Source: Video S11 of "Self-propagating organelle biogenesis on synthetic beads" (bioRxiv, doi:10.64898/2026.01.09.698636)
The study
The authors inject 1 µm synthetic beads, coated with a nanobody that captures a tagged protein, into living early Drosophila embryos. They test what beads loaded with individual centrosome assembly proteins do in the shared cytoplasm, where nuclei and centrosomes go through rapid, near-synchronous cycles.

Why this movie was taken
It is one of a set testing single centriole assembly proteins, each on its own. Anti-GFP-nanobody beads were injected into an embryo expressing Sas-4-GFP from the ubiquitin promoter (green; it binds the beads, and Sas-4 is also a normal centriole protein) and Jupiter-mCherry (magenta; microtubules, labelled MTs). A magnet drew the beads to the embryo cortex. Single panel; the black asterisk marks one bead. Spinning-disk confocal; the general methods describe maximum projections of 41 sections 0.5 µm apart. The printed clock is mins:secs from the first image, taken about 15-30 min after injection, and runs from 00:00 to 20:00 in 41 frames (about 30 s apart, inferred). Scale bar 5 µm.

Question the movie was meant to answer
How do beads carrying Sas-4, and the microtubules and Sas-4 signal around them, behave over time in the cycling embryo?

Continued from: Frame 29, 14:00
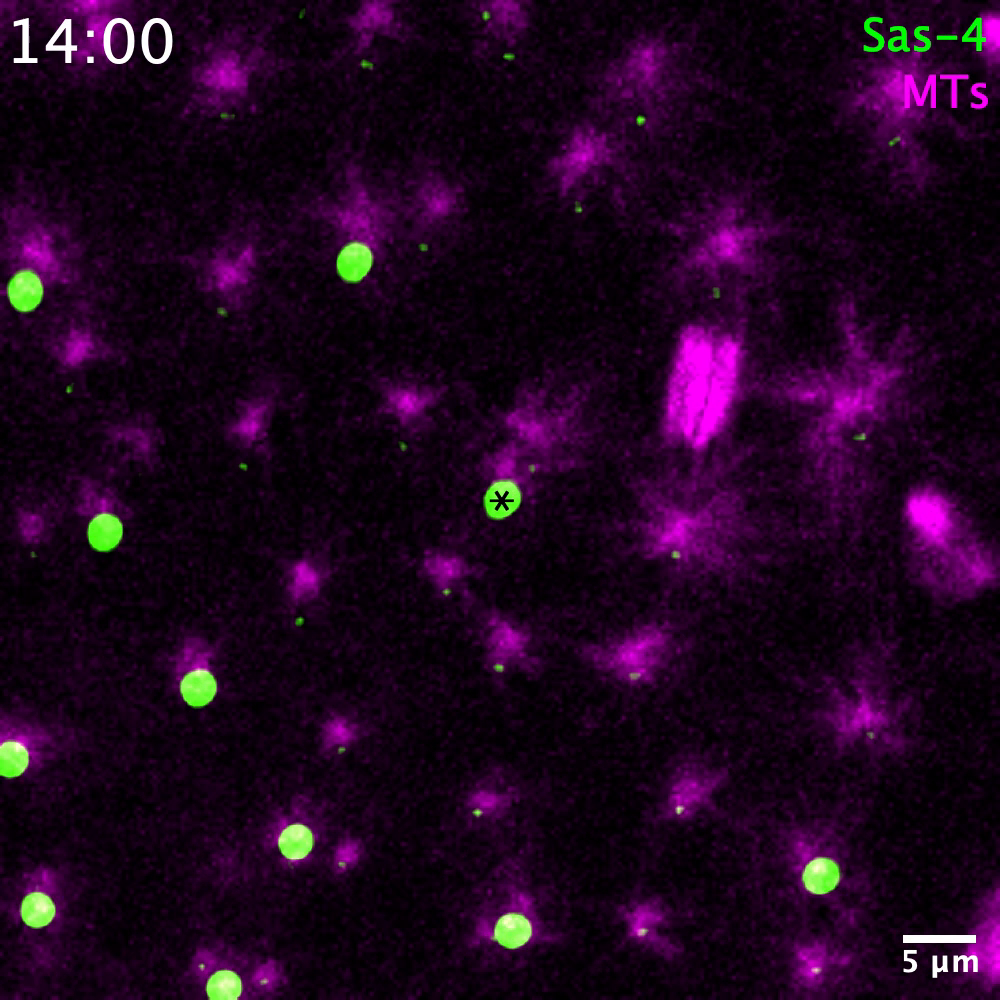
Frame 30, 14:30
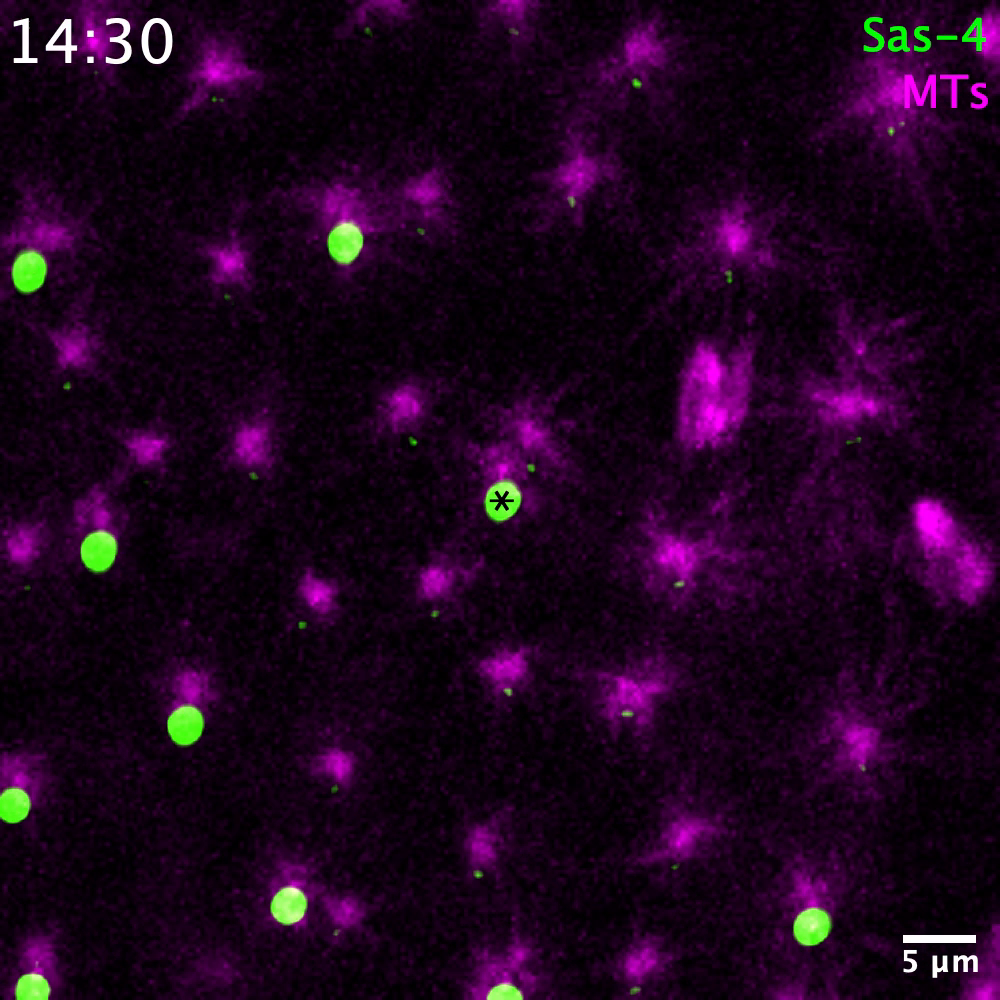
The embryo proceeds through telophase, and its centrioles again begin to disengage, much as at 04:00. The Sas-4 bar in the aster farthest from the beads now resolves into two dots nearly 1 µm apart. Bars at another large aster and one central spindle pole look paired too, though movement blur could still contribute there. The central spindle's microtubule block shortens from about 8.5 to 7 µm, dims and hollows, consistent with midzone disassembly around reforming nuclei.

The spindle's Sas-4-marked poles move from about 18 to 21.5 µm apart, but distant beads also spread by over 10% along this axis, so cytoplasmic stretch probably accounts for much of it.

Two distant Sas-4 beads that were nearly bare at 13:30 gain further microtubules, and others keep theirs as several patches sharpen with the free asters. The asterisked bead's patch and its satellite's aster, still about 3 µm away, remain distinct and similarly offset, strengthening the case that each has its own microtubules. A hidden centriole remains possible, and no new release is evident.

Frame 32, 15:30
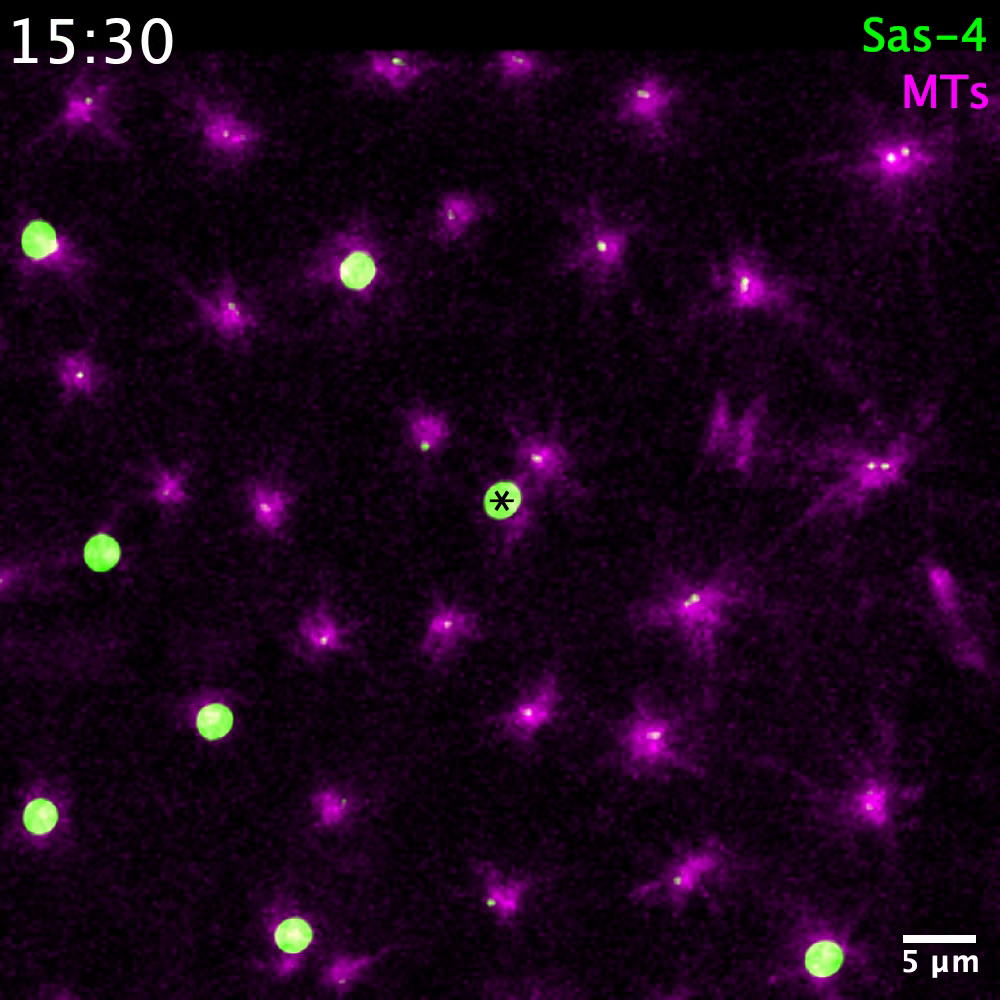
The embryo completes telophase and its centrosomes approach the next interphase. The central spindle's midzone dims and shortens from about 7 to 5.5 µm, leaving two slanted bundles, while its neighbour's thins to a weak strand, as residual interpolar microtubules disassemble. The central spindle's poles change only from about 21.5 to 22 µm apart, so their rapid separation has ended.

Sas-4 re-centres within most asters, yet two large asters retain resolved pairs about 1 µm apart and other signals remain elongated. This supports centriole disengagement over movement blur. The asterisked bead's satellite moves from about 3 to nearly 4 µm away and also becomes elongated. If it resolves into two dots, that would suggest a bead-associated structure can duplicate like a centriole.

The asterisked bead keeps only a small patch, now on the side away from its satellite, so the satellite alone probably does not supply it. Other beads vary: one is nearly bare, while another has a bright edge focus beside a microtubule patch, perhaps an emerging organiser.

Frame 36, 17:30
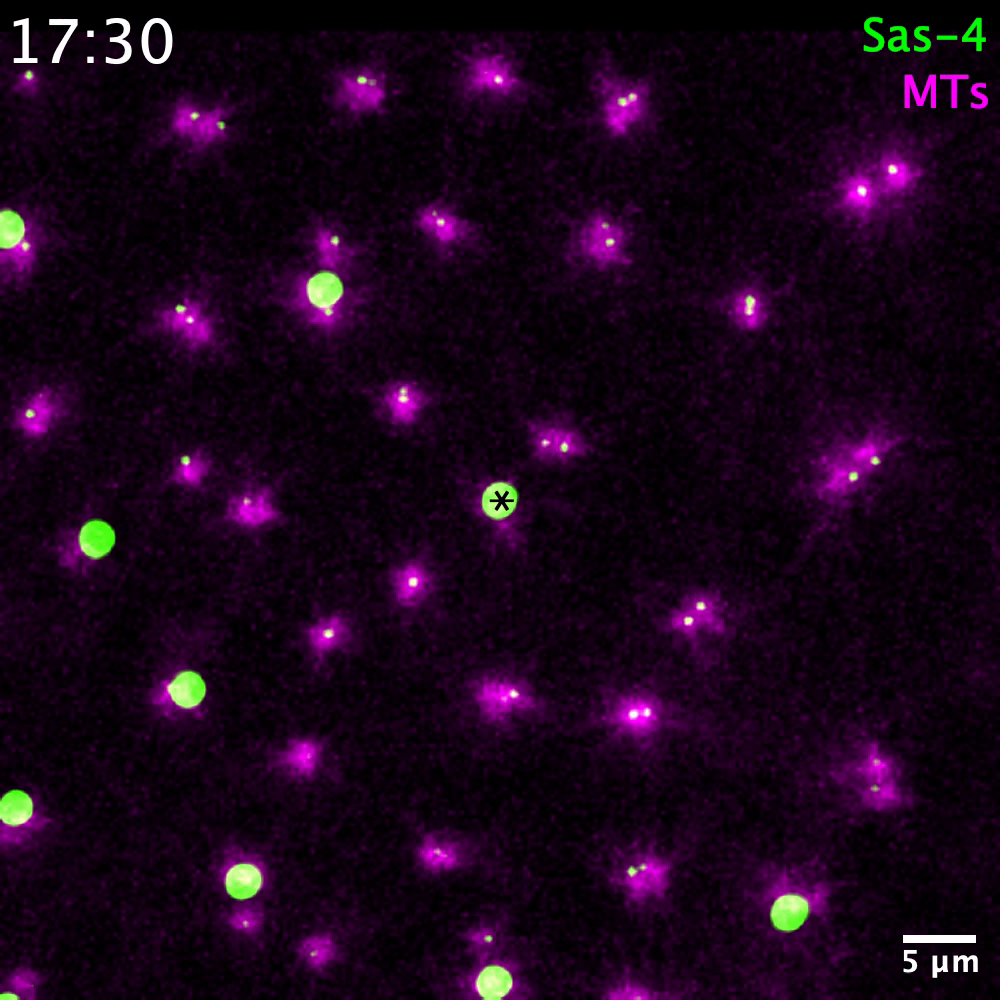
The embryo enters the next interphase, and its Sas-4 beads begin a second round of release, about 11.5 minutes after the first. The bead above and to one side of the asterisked one, compact at 15:30, gives off a dot that gains its own microtubules and reaches about 3.5 µm away; another remains near its opposite edge. The edge focus noted at 15:30 also becomes a separate dot beside a microtubule patch. Release is therefore probably tied to mitotic exit, although at least one bead still shows no dots.

The asterisked bead's nearest satellite moves to about 5 µm away and resolves into two dots 1.3 µm apart. A second dot that left this bead in the previous interphase also resolves into two, about 0.5 µm apart. This meets the test set earlier: they probably duplicated and disengaged like true centrioles, rather than being shed Sas-4 clumps, though whether they were made de novo or captured remains open. The bead itself keeps only a faint patch.

Most free and former spindle-pole pairs widen from about 1 to 1.3-2.6 µm, although one former pole of the central spindle stays near 0.8 µm, and the last midzone microtubules disappear.

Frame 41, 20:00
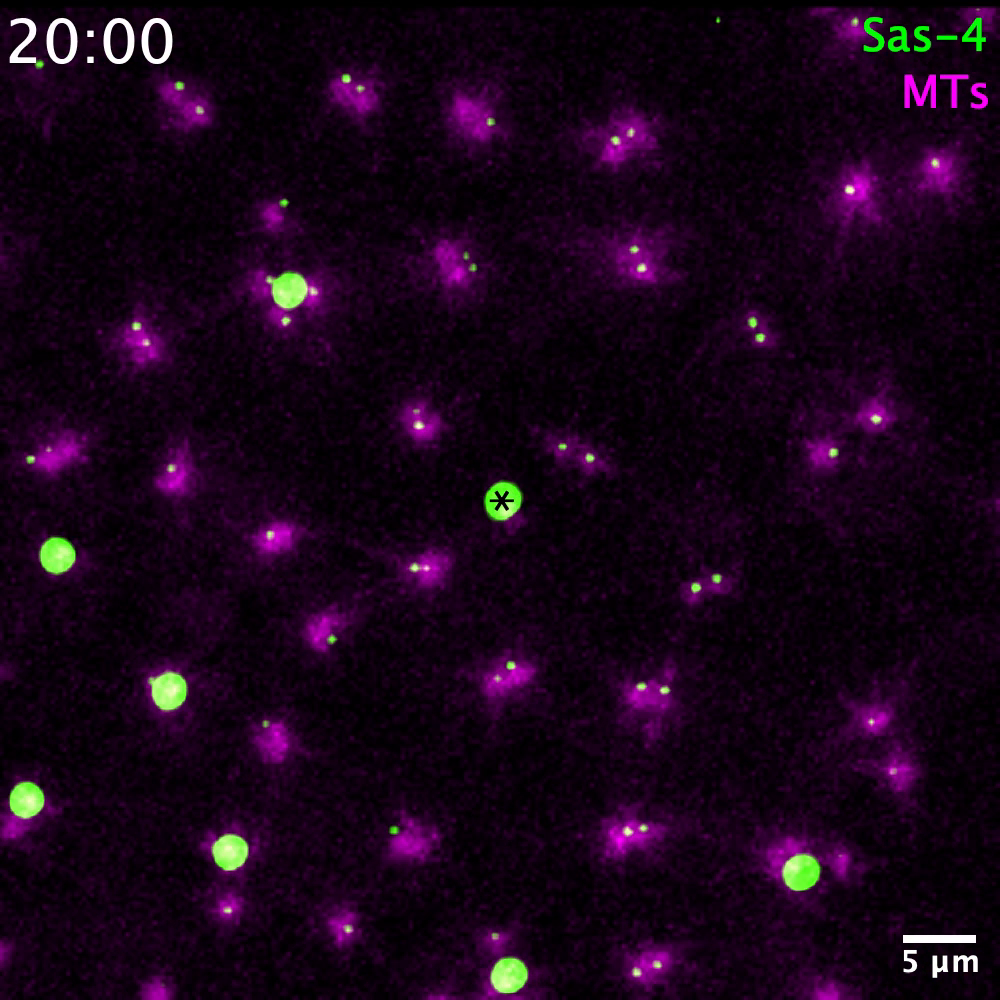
The embryo remains in interphase, and its duplicated centrosomes keep separating: three strong pairs, one from the neighbouring spindle's former pole, widen from about 1.9-2.5 to 3.7-6 µm. No nuclear haze or spindle has appeared.

The second round of Sas-4 release continues unevenly. The bead beside the asterisked one develops edge buds, so by 20:00 it has three close Sas-4 dots, each about 1.5-2 µm away, and its earlier dot has moved to roughly 6 µm. Successive dots from one Sas-4 bead favour local formation over chance capture, though earlier captured centrioles could have duplicated there. Another bead shows a small bud, while one stays bare.

The asterisked bead loses nearly all its patch and shows no new dot. Its nearest satellite's pair widens from about 1.3 to 2 µm, a second satellite's from about 0.5 to 1 µm, and a third gains a fainter partner about 0.8 µm away, so most of its offspring behave like disengaging centrioles. The nearest satellite's pair and the central spindle's two former poles keep bright Sas-4 but lose half or more of their microtubule signal, so Sas-4 alone does not set activity; they may have lost pericentriolar material.

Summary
In this embryo, one cytoplasmic cell cycle times both nuclear divisions and microtubule organisation away from nuclei. Spindles assembled at about 00:30-02:00, passed through anaphase and telophase by 02:30-04:30, re-formed at 10:00-12:30, and exited again from 13:00 to 15:30. Only centrosomes associated with nuclei built spindles, probably because chromosomes supply an additional local signal.

Sas-4 beads carried weak microtubule halos in mitosis and gained microtubules around exit, alongside free centrosomes, as expected when Cdk1 activity falls. By 06:00 small Sas-4 dots with their own asters appeared around several beads and moved away, taking much of the microtubule signal with them; further release appeared at 16:00-20:00. Beads varied, and some showed no dots.

Free centrosomes separated into pairs after each exit, multiplying without visible nuclei. Three of the asterisked bead's four satellites also became pairs after the second exit, by 20:00. Sas-4 beads therefore probably generate centriole-like organisers, although capture of existing centrioles remains possible.

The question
The movie answers this partly. It shows that many Sas-4 beads gain microtubules around mitotic exit (02:30-04:30, 13:00-14:30), and that many acquire satellite Sas-4 dots with asters in the following interphase (06:00-09:30, 16:00-20:00). Bead halos fade as satellites leave, but free asters and beads without satellites also dim as the next mitosis begins, so departure of satellites explains only part of it. Sas-4 coating alone clearly does not sustain strong microtubule organisation. Beads never form spindles.

The movie does not show whether satellites arise de novo, whether they have centriole structure, or whether microtubules are nucleated or captured. There is no control bead within it; in the study's separate Polo and Plk4 movies, beads show no comparable radial arrays or satellites, which argues against a general effect of beads or nanobody. Only two mitotic exits are seen. The large Sas-4-microtubule offsets at 04:00 and 14:00 probably reflect movement between exposures, limiting attachment claims then.

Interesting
1. Satellites apparently duplicate. Of the asterisked bead's four, one is a clear pair by 17:30 and 2 µm apart by 20:00, a second goes from about 0.5 to 1 µm apart, and a third gains a fainter partner. They could be functional centrioles; confidence is high for the first two pairs, moderate for the third, low for origin. Photoconverting pre-existing centrioles, adding Asl or Ana1 markers, and electron microscopy would test this.

2. Release recurs in the interphase after each exit, and one bead yields successive dots. Cell-cycle state may license formation or detachment. Confidence is moderate, with two cycles and uneven beads. Arresting the cycle, inhibiting Plk4 or removing Sas-6 could separate formation from detachment.

3. Three Sas-4 pairs lose half or more of their microtubule signal between 17:30 and 20:00 while Sas-4 stays bright: the nearest satellite's and the central spindle's two former poles. Typical free foci lose only about a quarter. They may have shed pericentriolar material or lie at an unfavourable depth. Confidence is high for weak signal and identity, low for cause. Imaging Cnn, Spd-2 and γ-tubulin would distinguish these.

